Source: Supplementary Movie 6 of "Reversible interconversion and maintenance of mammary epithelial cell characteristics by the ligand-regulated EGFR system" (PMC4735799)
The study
The authors grow MCF10A, a human immortalized mammary epithelial cell line, in medium containing either EGF ("E-cells") or amphiregulin, AREG ("A-cells"), two ligands of the same receptor used at equal molarity, and compare cell shape, cell contacts and migration.

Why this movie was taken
It appears to belong to a set of four (called 2a-d in the text) testing the role of the adhesion protein E-cadherin with a neutralizing antibody. By file order this is probably the last, 2d. The conditions are not listed for each file; this one may be A-cells with the antibody, but that is unsure, and it could be a control or E-cells. Label-free, phase-contrast-type live imaging in a single panel; no fluorescent marker. The printed clock runs from 1 h 00 min (round 7 of 289) to 36 h 40 min (round 221); rounds are about 10 min apart and movie frames about 20 min apart. No scale bar is shown.

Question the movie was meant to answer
How do the cells move and contact one another over time, and does blocking E-cadherin make any difference?

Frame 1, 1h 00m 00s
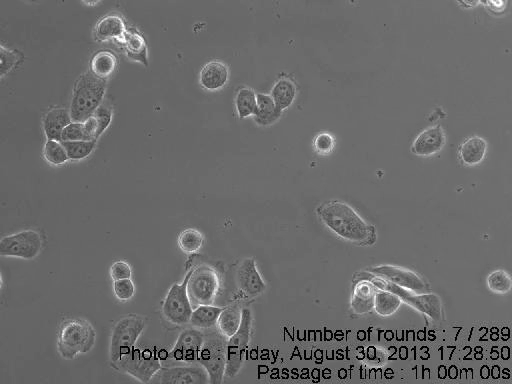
MCF10A cells are mammary epithelial cells that must choose between holding on to neighbours and crawling away. E-cadherin on each cell binds E-cadherin on the next and links through catenins to the actin cortex, while integrins grip the substrate and actin-driven lamellipodia pull the cell forward. EGF receptor signalling drives proliferation and motility and can loosen junctions; EGF and AREG engage the same receptor but can sort it differently after uptake, so they may set this balance differently. A neutralizing antibody would block E-cadherin binding from outside and so test how far cohesion depends on it, though whether this dish received antibody, and which ligand, is uncertain.

At 1 h the culture is sparse, with plenty of free substrate. Many cells already sit in small islands, their flattened bodies showing nuclei and nucleoli and meeting along narrow, sharp borders, so contact exists at the start, whatever molecule holds it. Others are single: some well spread, with thin lamellar margins, others round and phase-bright, so weakly attached, still spreading, in mitosis or dying. Two small round cells pressed together along a flat interface are probably recent daughters, though two cells that met would look alike. One frame cannot show motility or whether these contacts will last.

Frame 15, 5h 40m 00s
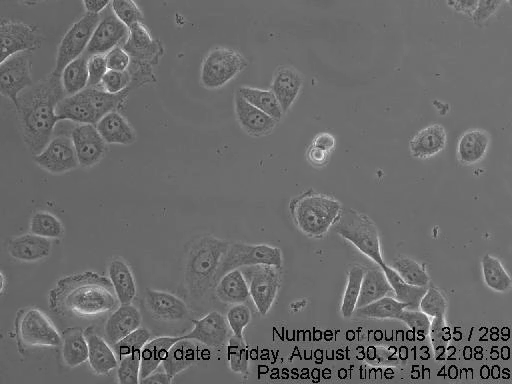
The cells are spreading and crawling while constantly remaking their contacts, so cohesion and motility coexist here. In the lower-central island, neighbours slide past each other; at about 4 h two are joined only by a thin tether, and by 5 h 40 min the group is looser, with gaps. The compact cluster to its right also opens, and one member sends a broad lamella toward a large single cell, trailing a stretched link to its neighbours. This suggests lamellipodial traction pulling against junctions that yield slowly.

Other contacts last: the trio of small cells flattens but stays joined, and the small round pair stays attached while spreading. The upper-left island enlarges as its cells flatten and cells nearby come into contact. Two isolated cells barely travel, so motility varies widely.

At the left edge a cell rounds by 3 h 20 min, is dumbbell-shaped at 4 h, and leaves two flattened daughters side by side. A long-rounded cell is now two-lobed, dividing or perhaps blebbing. Without the matched control, none of this shows an antibody effect.

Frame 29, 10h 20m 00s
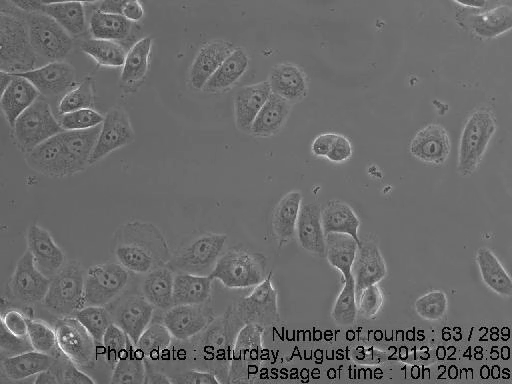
The lower cells are building a broad, mobile sheet in which contacts form, slide and sometimes fail. Separate lower-left groups and the nearby pair join the lower-central island, while a cell at its free edge holds a wide lamella facing open substrate, consistent with lamellipodia meeting and adhesion following. Not every contact holds: a lower-central cell reaches the cluster to its right by about 8 h, the link thins to a tether by 9 h 40 min, and by 10 h 20 min only a barely visible strand spans the gap between two pointed ends. Traction is probably outpulling that small junction, though active disassembly is possible. The upper-left island also reshuffles and opens internal gaps.

Division adds cells and contacts. The upper-central single cell rounds at 6 h 40 min and is two cells at 7 h; its daughters spread but stay joined, as does the trio. The earlier two-lobed cell now looks like a flattening pair with two nuclei, favouring division over blebbing. A cell near the left edge rounds at 9 h 20 min and is a bright dumbbell 20 min later, so it too has divided.

Cohesion clearly persists, but without the control its dependence on E-cadherin remains untested here.

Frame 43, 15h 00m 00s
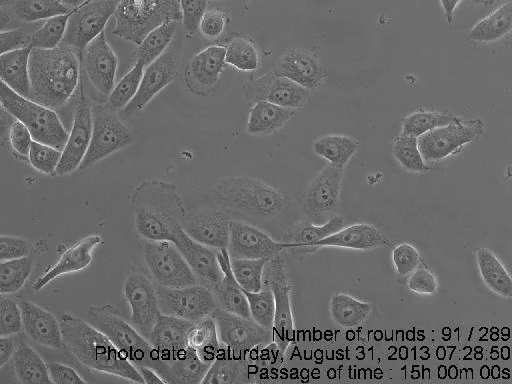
The cells keep losing contacts and rebuilding them, so a failed junction does not mean lost adhesive competence. The right-hand cluster, which had broken from the lower sheet, is broadly joined to it again by 12 h 40 min, yet by 15 h one cell has pulled outward, still linked by a long, thin process. At 12 h 40 min another cell drags a fine tether to a neighbour; it is gone by 13 h 20 min. Probably front traction outruns disassembly of rear contacts.

Two formerly separate cells on the right touch by 12 h; one rounds by 13 h 20 min, and a three-cell cluster follows, best explained by division. The compact two-lobed pair spreads quickly from about 12 h but stays joined. The trio shifts from a triangle to a row without separating.

A gap opens at the lower left, where a lone cell changes from broadly spread to tailed, with no lasting partner. Neighbouring cells thus behave very differently in the same medium, so these events alone cannot identify an antibody effect.

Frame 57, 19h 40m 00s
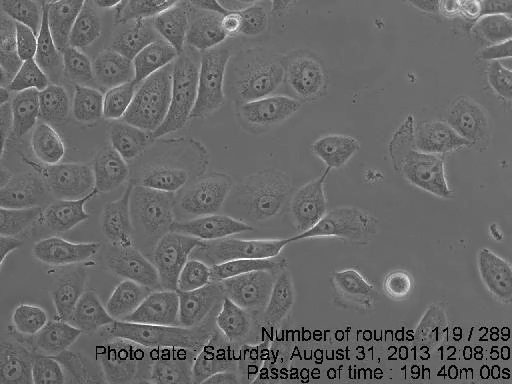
The cells are knitting the two left-hand groups into one sheet, as migration, spreading and division together fill the gap between them. The lone tailed cell in that gap is replaced by a sphere at 15 h 20 min and a joined pair at 15 h 40 min, so it most likely drew in its tail to divide, and the open area around it then fills. The upper-left island loosens and reshuffles from 15 h 40 min, then meets the lower sheet by about 19 h. Several cells round up at 16 to 19 h, most conspicuously at 18 h, when about six of some sixty cells in clear view are round or just split. Many are followed into pairs within 20 to 40 min, and the island then holds more, smaller cells, favouring mitosis over wholesale death, though not every round cell can be followed.

Some weak contacts endure. The cell pulled outward at 15 h moves farther until about 17 h, then comes back, broad-fronted and still tailed toward the sheet, probably because rear adhesion and contractility oppose its front. The right-hand trio opens and closes without dispersing, whereas the small bright pair below it has come apart by 15 h 40 min. Adhesion is clearly sufficient to build a sheet; whether E-cadherin supplies it remains unresolved.

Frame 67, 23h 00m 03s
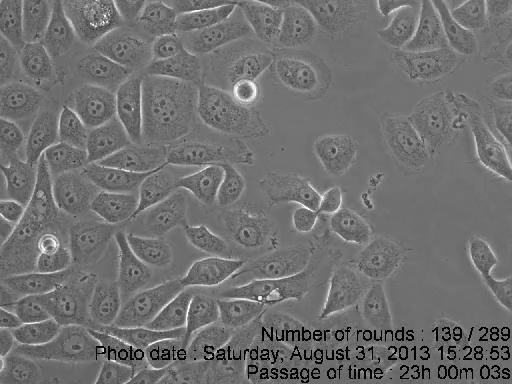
The cells are now turning a loose sheet into a denser one largely by dividing within it, while the free edge fills slowly. Several rounded cells each give two flattening cells within about 20 to 40 min, confirming mitosis: in the lower sheet, at the upper left and beside the lamella-bearing edge cell.

Daughters differ in how long they hold together. The isolated round cell on the right yields two cells linked by a thin strand at 20h 20m, and apart 20 min later. The right-edge cell divides by 22 h, yet its daughters remain connected. Another cell rounds at 22h 20m and leaves two small daughters meeting at a narrow point among neighbours, so division also rearranges contacts. Local traction and free space probably influence which pairs separate.

The tethered outward cell's area fills with loosely joined cells, whereas the triangular cell loses its link by 20h 20m and barely travels. One member of the upper-central trio has just rounded, probably entering mitosis. Separation in open space alone does not show E-cadherin blockade.

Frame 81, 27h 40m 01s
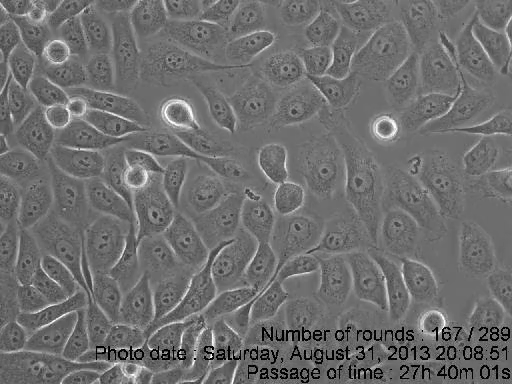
The cells are now turning an open-edged sheet into a nearly continuous layer: the wide space at the upper right is crossed by spread cells, leaving only small gaps. Migration contributes directly. A large front cell advances to the isolated cell facing it by 24 h 40 min, and they lie side by side soon after, probably joining once their lamellae meet.

Division contributes at least as much. At 24 h 40 min about six cells in the left half of the sheet are round or just split, and those still round are pairs 20 min later, leaving clusters of small polygonal cells by 26 h. The rounded member of the upper-central trio has become two flattened daughters by 23 h 40 min, confirming mitosis. In the centre, a cell rounding at 27 h is replaced by two cells joined at a narrow neck 40 min later. A very large, flat cell in the left sheet rounds late, trailing a point, so it may be entering mitosis.

Crowding has not locked the cells in place. Tapered cells thread between polygonal neighbours, and thin processes stretch across borders, suggesting that junctions still slide under traction. Crowding alone could also increase contact, so E-cadherin's role remains unresolved.

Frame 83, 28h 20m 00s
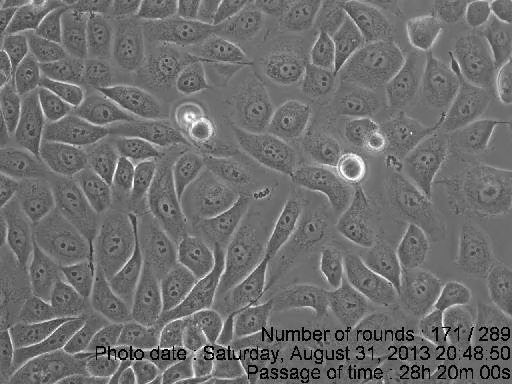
The layer is thickening in cell number through a burst of divisions, and cells that detach to divide are quickly taken back into contact. The large left-sheet cell withdraws its point, becomes a full sphere by 28 h and is two bright bodies at 28h 20m, supporting the earlier guess of mitosis; death is less likely, though one body is brighter and more granular inside. Just below it, another rounded cell splits by 28 h, and its daughters soon lie flat against each other along a straight border, so cytokinesis and re-adhesion take well under an hour.

Respreading is uneven. Of the right-hand round cell's products, one has flattened while the other remains small and round, probably reflecting differences in substrate grip. The central pair crawls and elongates yet still meets at a narrow tip, perhaps a persistent midbody bridge or a small junction. Nearby, another cell has newly rounded.

Space between daughters and neighbours stays negotiable, but the adhesion molecule responsible is still untested.

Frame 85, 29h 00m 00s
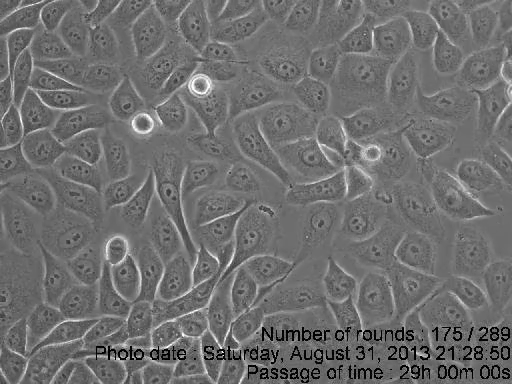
The cells keep dividing within the layer, and each round of detachment and respreading gives neighbours space to move. The rounded right-central cell becomes two tapered daughters by 28h 40m, which flatten among their neighbours by 29 h. The retracting upper-right cell follows the same course, confirming mitosis in both. The earlier left-sheet division is less even: one daughter spreads while the other stays round, as does the small round cell at right, so slow attachment or damage is possible.

New cells enter mitosis at left. One large flat cell rounds to an oval crossed by dark bands, probably aligned or separating chromosomes. The sister pair nearby shows how labile contact is: its straight border shrinks to a point by 28h 40m, then lengthens again at a slant. Beside them a cell fans into free space, drawing out a tail, while the large isolated right-hand cell retracts into a spindle. Motility thus persists amid crowding, without identifying the adhesion molecule involved.

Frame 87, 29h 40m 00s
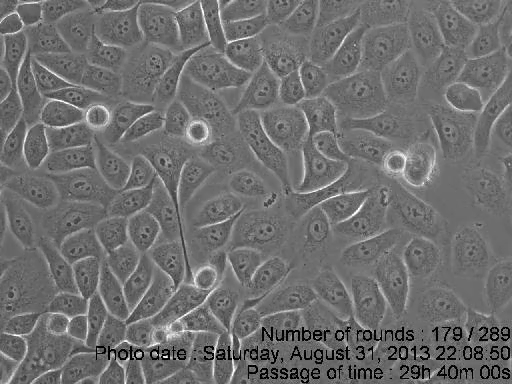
The cells are still dividing in a burst, and their re-spreading now fills space quickly while the layer keeps flowing. The banded cell at left was in anaphase, as suspected: it is two bright bodies by 29h 20m and two flattened, polygonal neighbours 20 min later. Rounded cells at the upper left corner and lower left likewise become small pairs, and another bright pair lies near the bottom. A freshly rounded cell at upper left shows a dark bar, probably a metaphase plate. The daughter that stayed round after the left-sheet division and the small round cell at right are both gone by 29h 20m, with flat cells in their places, so slow attachment fits better than damage. A second sphere close to that daughter, already round at 29 h, instead becomes a small pair, so it was a separate mitosis.

Tails show adhesion failing unevenly. The fanned cell's body moves away while its anchored rear thins into a long strand, whereas a tapered cell nearby has withdrawn its tail. The retracting right-hand cell rounds and lies against a smaller sphere; their kinship is unclear.

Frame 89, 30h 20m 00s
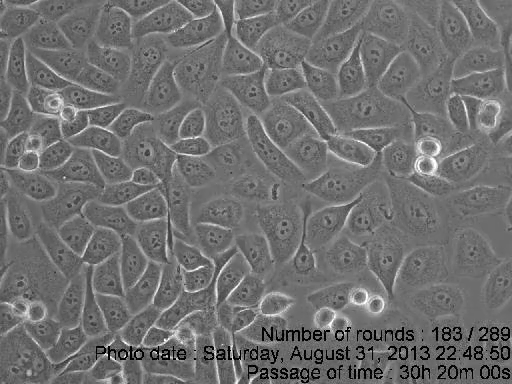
The cells are still entering mitosis in a dense burst, and they now pass through rounding and cleavage very quickly. Near the lower right, two cells in a flat area become spheres by 30 h and two bright pairs 20 min later, leaving open substrate around them. The two oval cells at upper left and the round cell in the large left-hand cell's vicinity do the same. Cdk1-driven loss of focal adhesions and a stiffer actomyosin cortex probably power this rounding.

Recovery is just as fast: the round cell beside the long strand becomes two daughters sharing a straight border by 30 h, and these are polygonal members of the layer at 30h 20m. The two touching right-hand cells prove to be separate mitoses: the smaller splits by 30 h, the larger 20 min later.

Between divisions, a central cell crawls into the loosened space, drawing out a thin tail. Rounding thus repeatedly relaxes crowding, without testing E-cadherin.

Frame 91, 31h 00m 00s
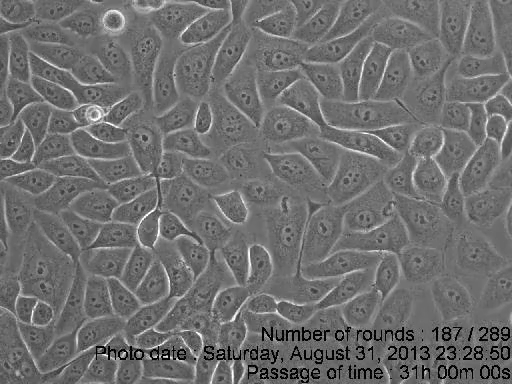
The cells are now mostly leaving mitosis, and respreading daughters close much of the space that rounding had opened. Both bright pairs near the lower right are gone by 30h 40m, replaced by flattened cells, while the oval cell just beside them divides and its daughters are flat but joined at a narrow neck by 31 h. Rebuilt focal adhesions and Rac-driven protrusion probably power such spreading. The right-central daughters first share a broad border, then draw in to a shorter contact as they spread, so junction and traction are still being balanced. One upper-left product stays round and bright, perhaps slow or dying, while a fresh sphere nearby has probably entered mitosis.

The central tailed cell crawls on into the loosened area, its rear still anchored by a triangular foot. The dark rod above it turns over 40 min beside an intact nucleus without rounding, so it is probably debris or an inclusion, not chromosomes. E-cadherin's role remains untested.

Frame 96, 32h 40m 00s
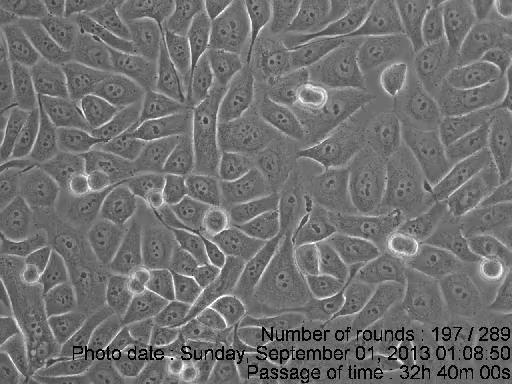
The cells have begun another run of divisions, so the recovery at 31 h was a lull rather than the end of the burst. At centre-left, the teardrop cell is two spheres by 31h20m and two wedge-shaped neighbours by 31h40m; the angular cell to its right rounds, then splits across a straight border just as fast. The fresh upper-left sphere also divides, confirming mitosis, whereas its long-bright neighbour can no longer be identified after 31h20m. At 32h40m new pairs and spheres are scattered through the layer, so mitosis persists despite crowding.

Rounding also exposes adhesion. Right of centre, a long spindle gathers into a bright teardrop with a trailing process by 32h20m; it is probably the two-lobed body seen 20 min later partway back along that line, pulled by a still-anchored tail. By contrast, the large tailed cell at left broadens its strand into a wide, blocky body, so thin processes can regrow rather than only snap or retract.

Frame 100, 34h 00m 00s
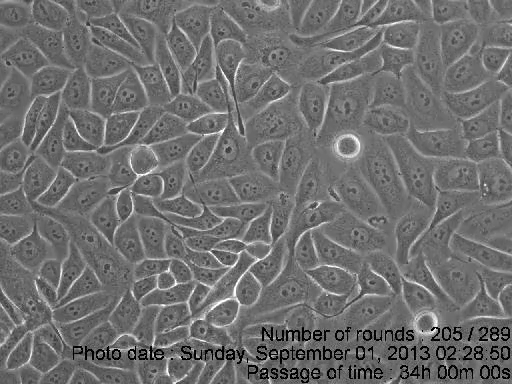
The cells are completing this run of divisions and re-entering the layer, with fewer new cells rounding up to replace them. The two-lobed body right of centre is two spheres by 33 h, confirming that the dragged spindle was in mitosis. The bright teardrop beside it and two rounded right-hand cells split just as quickly; all four pairs are flat or nearly so by 33h20m to 33h40m. At centre-left, later divisions leave small lens-shaped and polygonal cells packed tightly together.

Entry into mitosis can be slower. A pointed cell near the centre draws in its tip and flattened edges over about an hour, becomes compact and angular by 33h40m, then is a sphere at 34 h, probably as focal adhesions dissolve and the cortex stiffens. Nearby, an elongated cell draws its body away from a tip that stays almost where it was from 33 h, leaving a long, narrow tail between its neighbours. The tip is probably still gripped by substrate or neighbours while the rest of the cell retracts, so crowded borders still yield, whichever adhesion molecule holds them.

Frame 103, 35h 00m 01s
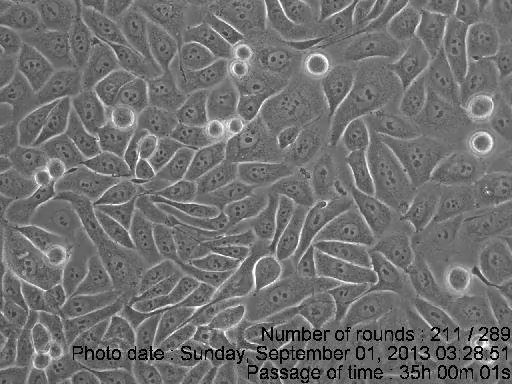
The cells have begun another wave of division, so the drop in rounding at 34 h was only a pause, and entry into mitosis varies in speed. The slowly contracting cell near the centre is two spheres by 34h20m, confirming mitosis, and by 35 h its daughters are elongated and joined end to end. The cell with the long tail withdraws it by 34h40m and is two spheres at 35 h, so that tail was probably the last anchored process of a cell already preparing to divide.

A lens-shaped cell just below goes from flat to paired spheres within 40 min, and a polygonal cell nearby becomes a sphere in 20. By contrast, a lower-central cell narrows to a bright teardrop over the hour and has not yet divided, perhaps because its tip remains gripped between neighbours.

Several new spheres at right and left suggest more divisions soon. Proliferation persists in this nearly closed layer, without testing E-cadherin.

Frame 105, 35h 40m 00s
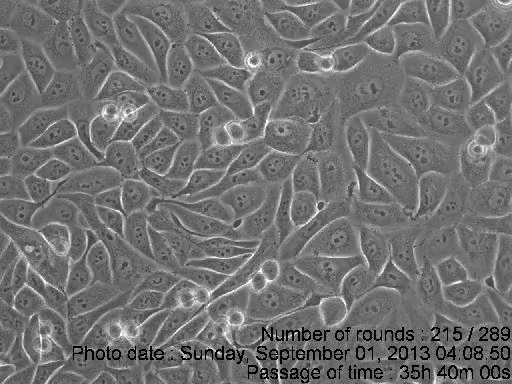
The cells are carrying the new wave of division through cytokinesis, and the teardrop cell shows that a gripped tip does not stop mitosis. It frees itself into a sphere by 35h20m and is two bodies at 35h40m, so its narrowing was a slow entry into mitosis.

The round cells at right also split. The lowest is a stacked pair at 35h20m and two flat, polygonal neighbours 20 min later, whereas the middle one still has rounded products. Recovery can differ even between sisters: in an upper-central pair one daughter flattens while the other stays small and bright, probably through uneven substrate grip. Near the lower edge, an angular cell becomes a bright pair within 20 min, and another cell is just rounding.

Between divisions, a central cell briefly fans a lamella beside tapered neighbours, so protrusion persists under crowding. E-cadherin's role remains untested.

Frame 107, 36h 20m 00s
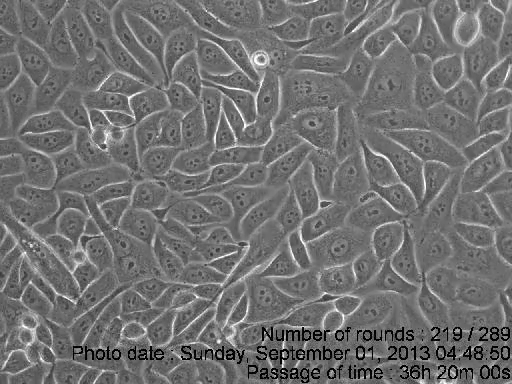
The cells are mostly restoring the layer after division, while a few more enter mitosis. The rounded pairs at centre and right flatten into narrow or polygonal neighbours by 36h to 36h20m, including the right-hand products that lagged before, so rebuilt substrate grip and cell contacts usually follow cytokinesis quickly. Just below the upper-left pair, another cell is round at 36h and two-lobed 20 min later; the angular cell near the lower edge likewise rounds and becomes two joined bodies. An oval, bright-edged cell at the upper right has newly rounded and is probably entering mitosis.

The small bright upper-central sphere still has not spread, so poor attachment or death becomes more likely for it. A large granular cell at left narrows into a spindle, perhaps starting to round.

Near the centre, a tapered cell shortens its long tail to a small triangular foot as neighbours close around it. Borders stay adjustable in this packed layer, still without identifying E-cadherin's role.

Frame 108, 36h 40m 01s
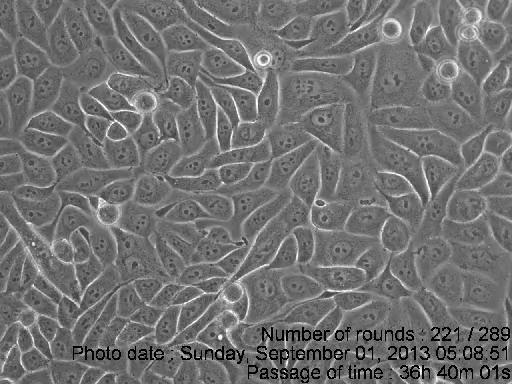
The cells are entering another cluster of mitoses while the last daughters settle back into the layer. The oval upper-right cell is now two spheres, confirming that it was dividing. Below it a polygonal cell has become a sphere within 20 min, as have cells nearer the top edge, at upper left and near the bottom centre, probably as they release focal adhesions and stiffen their cortex. Meanwhile the two-lobed upper-left cell leaves small, flattened neighbours, one still compact and bright-edged, and the joined bodies near the lower edge have also flattened.

At centre-left, a small wedge-shaped cell has probably rounded into the sphere beside a ragged bright remnant, while the large neighbouring cell withdraws its long arm, so rounding and retraction remodel contacts together. The large granular cell at left narrows further but has not rounded.

The small upper-central sphere still fails to spread, strengthening the case for poor attachment or death. Neighbours remain closely apposed, but this does not show E-cadherin's contribution.

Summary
MCF10A cells build an epithelial layer by balancing three processes: lamellipodia pull them over the substrate, junctions hold neighbours together, and division adds cells. At 1 h they are singles and small islands covering about a quarter of the field. By 5 to 15 h they spread, crawl and repeatedly lose and remake contacts; the right-hand cluster joins the lower sheet, has almost parted from it by 10 h 20 min and is broadly joined again by 12 h 40 min. The left-hand groups merge by about 19 h, when cells cover about three quarters of the field, and by 27 h 40 min migration and division have made a nearly continuous layer.

Cells divide throughout, with conspicuous clusters of mitoses already at about 18 h and 24 h 40 min. From 27 h to the last frame at 36 h 40 min mitoses are frequent in absolute number, but so are cells: by rough hand counts about 6 of 60 cells are round or just split at 18 h and about 9 of 130 at 35 h, so division does not become more common per cell. Cells withdraw their edges, round up and split, and many daughters flatten back into contact within 20 to 40 min. Cell-cycle control of focal adhesions and cortical actomyosin probably drives this cycle; in other cells CDK1 triggers adhesion loss at mitotic entry (PMC9106588, PMC6122981). Tapered cells and thin tails persist, so the packed layer still rearranges, with most cells smaller and more polygonal than at 19 h 40 min.

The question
The movie answers the first half clearly. Cells move individually while keeping changeable contacts: neighbours slide, tethers stretch and break (8 to 10 h 40 min), lost contacts re-form (12 h 40 min), and the packed layer keeps rearranging at 36 h 40 min.

The second half needs the sibling movies, which carry the same clock and dates. In Movie 5 the cells grow as smooth, flat islands with straight shared borders and few loose tails, like the compact colonies of Movie 2. Here, as in Movies 3 and 4, they form a looser sheet. At about half coverage these cells expose roughly a third more free edge than those in Movie 5, and Movies 3 and 4 slightly more still. If file order holds, Movie 5 is A-cells and this one A-cells with antibody, and the contrast suggests that E-cadherin blockade loosens A-cell colonies without abolishing contact. That is conditional: files are not labelled by condition, each is a single field, and this one starts more crowded. Contacts that survive would not be surprising, since MCF10A cells also carry P-cadherin at their junctions (PMC2910720) and keep cell-cell contact, with gaps, when E-cadherin is deleted (PMC4131020). Speed, neighbour exchange and contact lifetime at matched density, in labelled replicate fields, would test it.

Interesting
First, division continues in the packed layer, so contact inhibition may be weak here. The apparent bursts and lulls (31 h, 34 h) may not be true waves: the counts are small and vary little more than chance would give. Counting mitoses per cell over several fields, with a FUCCI reporter and YAP staining, would test both.

Second, some cells enter mitosis slowly while a tip remains gripped: one leaves a long tail at 34 h before dividing by 35 h, and the teardrop cell frees itself and divides by 35 h 40 min. Residual adhesion may delay rounding; the sequence is clear, the cause a guess. Imaging paxillin and a Cdk1 reporter while altering substrate adhesion would test it.

Third, a few very large, flat cells persist among small ones. At 36 h 40 min, one in the upper centre has several dark bodies in its nuclear region, perhaps many nucleoli. Such cells could be polyploid, senescent or merely well spread; I have low confidence in any of these. DNA content, lamin and senescence staining, with lineage tracking, would distinguish them.

